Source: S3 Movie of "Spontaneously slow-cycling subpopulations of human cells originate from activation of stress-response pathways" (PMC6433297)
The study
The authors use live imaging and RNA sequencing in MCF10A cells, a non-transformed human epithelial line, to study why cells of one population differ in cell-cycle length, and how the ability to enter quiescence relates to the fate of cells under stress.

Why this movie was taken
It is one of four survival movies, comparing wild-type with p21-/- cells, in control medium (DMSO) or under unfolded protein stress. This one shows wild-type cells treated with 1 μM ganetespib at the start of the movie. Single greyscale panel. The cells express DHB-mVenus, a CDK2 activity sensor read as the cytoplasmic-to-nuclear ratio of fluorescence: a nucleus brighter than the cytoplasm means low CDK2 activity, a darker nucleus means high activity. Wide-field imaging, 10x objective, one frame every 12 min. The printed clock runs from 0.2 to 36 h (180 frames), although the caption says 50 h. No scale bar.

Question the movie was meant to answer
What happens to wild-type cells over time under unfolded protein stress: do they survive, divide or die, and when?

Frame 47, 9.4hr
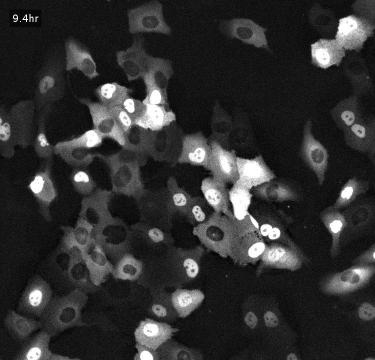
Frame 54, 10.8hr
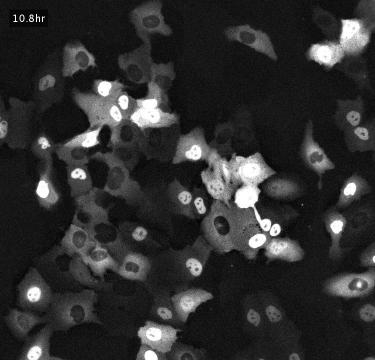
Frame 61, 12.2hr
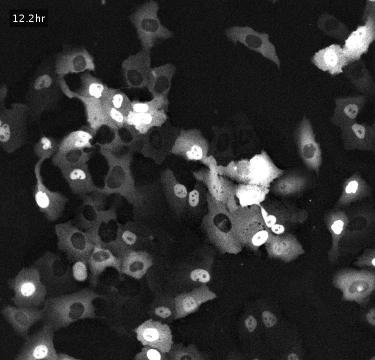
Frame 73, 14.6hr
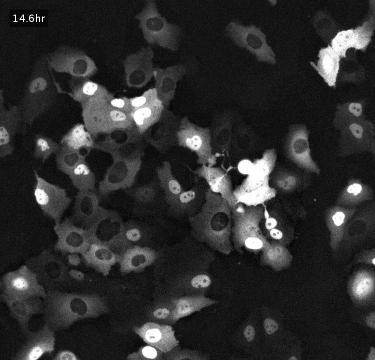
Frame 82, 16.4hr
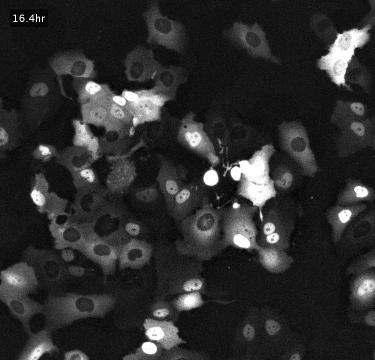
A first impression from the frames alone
Cells with long-low CDK2 readout enter mitosis only hours after the sensor leaves the nucleus, and their progeny are abnormal. Seen: the two central cells keep sensor-filled nuclei for roughly the first 9 h, then the nuclei fade to about cytoplasmic level from about 9.6 h. They retract or round at about 13 h and 15.4 h without a lasting, strongly dark nucleus. The bottom cell follows a similar but slower path: sensor-filled early, nearly even by about 12 h, a sphere by 18 h. The central mitoses last hours and appear to leave several cells with lobed or flower-shaped nuclei. The bottom daughters barely spread and later bleb. Known: S phase normally takes many hours and runs with clearly active CDK2. Inference: either these cells already held replicated DNA while CDK2 was low (G2 exit and re-entry), or they entered mitosis with incomplete replication, and premature mitosis, not only a spindle fault, made the lobed nuclei. Loss of WEE1, described as an HSP90 client, could allow this. Contraction or a leaky nucleus could imitate CDK2 activation.

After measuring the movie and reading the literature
Three drug-treated cells divide without visibly dark nuclei
In one drug-treated movie, three cells whose nuclei had been full of the cell-cycle sensor rounded up to divide 3 to 8 hours after the sensor faded there, and two of them left cells with lobed nuclei, but nothing in the movie shows whether their DNA had been copied first.

The decisive tests cannot be run: there is no DNA, PCNA or WEE1 signal, and the display is clipped. What follows is therefore a sequence seen in three cells, with its cause untested.

The sequence is real in 3 of 3 named cells. B, C and D hold the sensor in the nucleus for about ten hours, the nuclear signal falls, and they round about 3.2, 5.5 and 7.5 h later without a lasting dark nucleus. B and C stay round for about 4-6 h and leave lobed or clustered nuclei; D splits into two small daughters. The left cell of the upper pair never divides; the second dividing cell lies below it.

I first took this for a readout effect in bright cells, and part of that survives. In the DMSO movie, 8 selected bright cells divide without a visible dark nucleus, and one is clearly brighter in the nucleus until about 1.5 h before rounding. The fair test went against a general brightness effect. Brightness at rounding, when the compartments mix, does not separate the groups in the treated movie (p=0.24-0.57), and only one of three measures does so in DMSO. Several bright cells show dark nuclei. All 8 DMSO cases come before frame 121, mostly in thick cells; the 6 readable later mitoses and all 11 in the p21-/- control have dark nuclei. No control cell shows a 3-8 h gap. My earlier brightness test was partly circular.

Nor is the outcome tied to the low history. Three of three early treated mitoses divide in two, including not-dark cell R, although R's daughters are somewhat lobed. Two dark-nucleus cells that round late stay spherical or burst. Time in drug could explain faulty division; against that, no dark-nucleus cell was seen to leave lobed progeny.

Three readings remain: cells already in S/G2 with a hidden partial sensor exit (about 40%), G2-exited cells re-entering mitosis (25%), and under-replicated mitosis (12%). Large nuclei fit the first two but are a weak proxy. Control G2 traces in Fig 4B lie mostly at about 0.8-1.5, above these cells, by a different measure.

The paper plots survival by CDK2 class, including this dose in S7 Fig, and conversion from high to low; the sequence was not found there. The nearest opened paper is PMC10338338, on MCF10A cells that become 4N with low CDK2. What is left as new is three cells, two with lobed progeny. Interpretation: cannot tell.

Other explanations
G2 cells with replicated DNA and truly low CDK2 that re-enter mitosis (about 25%). For: nuclear areas of B, C, D about 150-325 px in frames 20-40 against 52-126 px in recent daughters; p21-competent MCF10A cells can be 4N and CDK2 low (PMC10338338); 0 of 11 such mitoses in p21-/- DMSO. Against: non-dividing nuclei are as large, area is a weak proxy, and history before frame 1 is unseen.
Mitosis with under-replicated DNA, e.g. WEE1 loss (about 12%). For: 3-8 h gaps are short beside the roughly 10-15 h G1-S-G2-M (Fig 1D); C/N 0.5-0.7 is below most control G2 traces in Fig 4B, about 0.8-1.5, although my ratio is not theirs. Against: no DNA or WEE1 data; ganetespib lowers CDK1 and gives G2/M arrest in PMC12026307.
Contraction or overlap imitating sensor exit (about 18%). For: B slides under a bright neighbour; D brightens while contracting. Against: C's nucleus fades while flat.
Detachment, not mitosis (about 5%). Against: all three split or respread as nucleated parts; no chromosome marker confirms it.

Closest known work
Nearest opened: PMC10338338 (by keyword): MCF10A cells lose CDK2 activity in S/G2 and become 4N, G0-like after loss of CDK4/6 or mitogen signalling. Same line and state; trigger differs, and rounding from that state into lobed progeny was not in the passages read.
PMC3327673 (opened by keyword): HSP90 inhibitor AUY922 with radiation gives more micronuclei and mitotic entry with unresolved damage. Same drug class; differs in irradiation and no CDK2 history.
PMC12026307 (opened by keyword): ganetespib lowers CDK1 and arrests hepatoblastoma cells in G2/M; argues against early entry.
PMC5418196 and PMC5650293 (not opened, abstracts only): G2 exit after damage; abnormal mitosis after WEE1 inhibition.
Left as new: only that 3 ganetespib-treated wild-type cells went from a low reading to mitosis within 3-8 h, 2 with lobed progeny.

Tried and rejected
The patch brightness test is withdrawn as proof: partly circular and one bright dark-nucleus cell was left out; its replacement gave no separation in S3. C/N before about frame 50 (clipping) and for B after frame 54 (neighbour) is not used as a ratio. Sphere detection gave many false hits (211 tracks in S1), so events are selected by eye, not a census. Backward tracks failed for several crowded or edge S1 cells. Nuclear area as ploidy: inconclusive. Most late S4 spheres are deaths. Searches on HSP90 with WEE1, on mitotic defects and on sensor expression gave no direct live-imaging match.

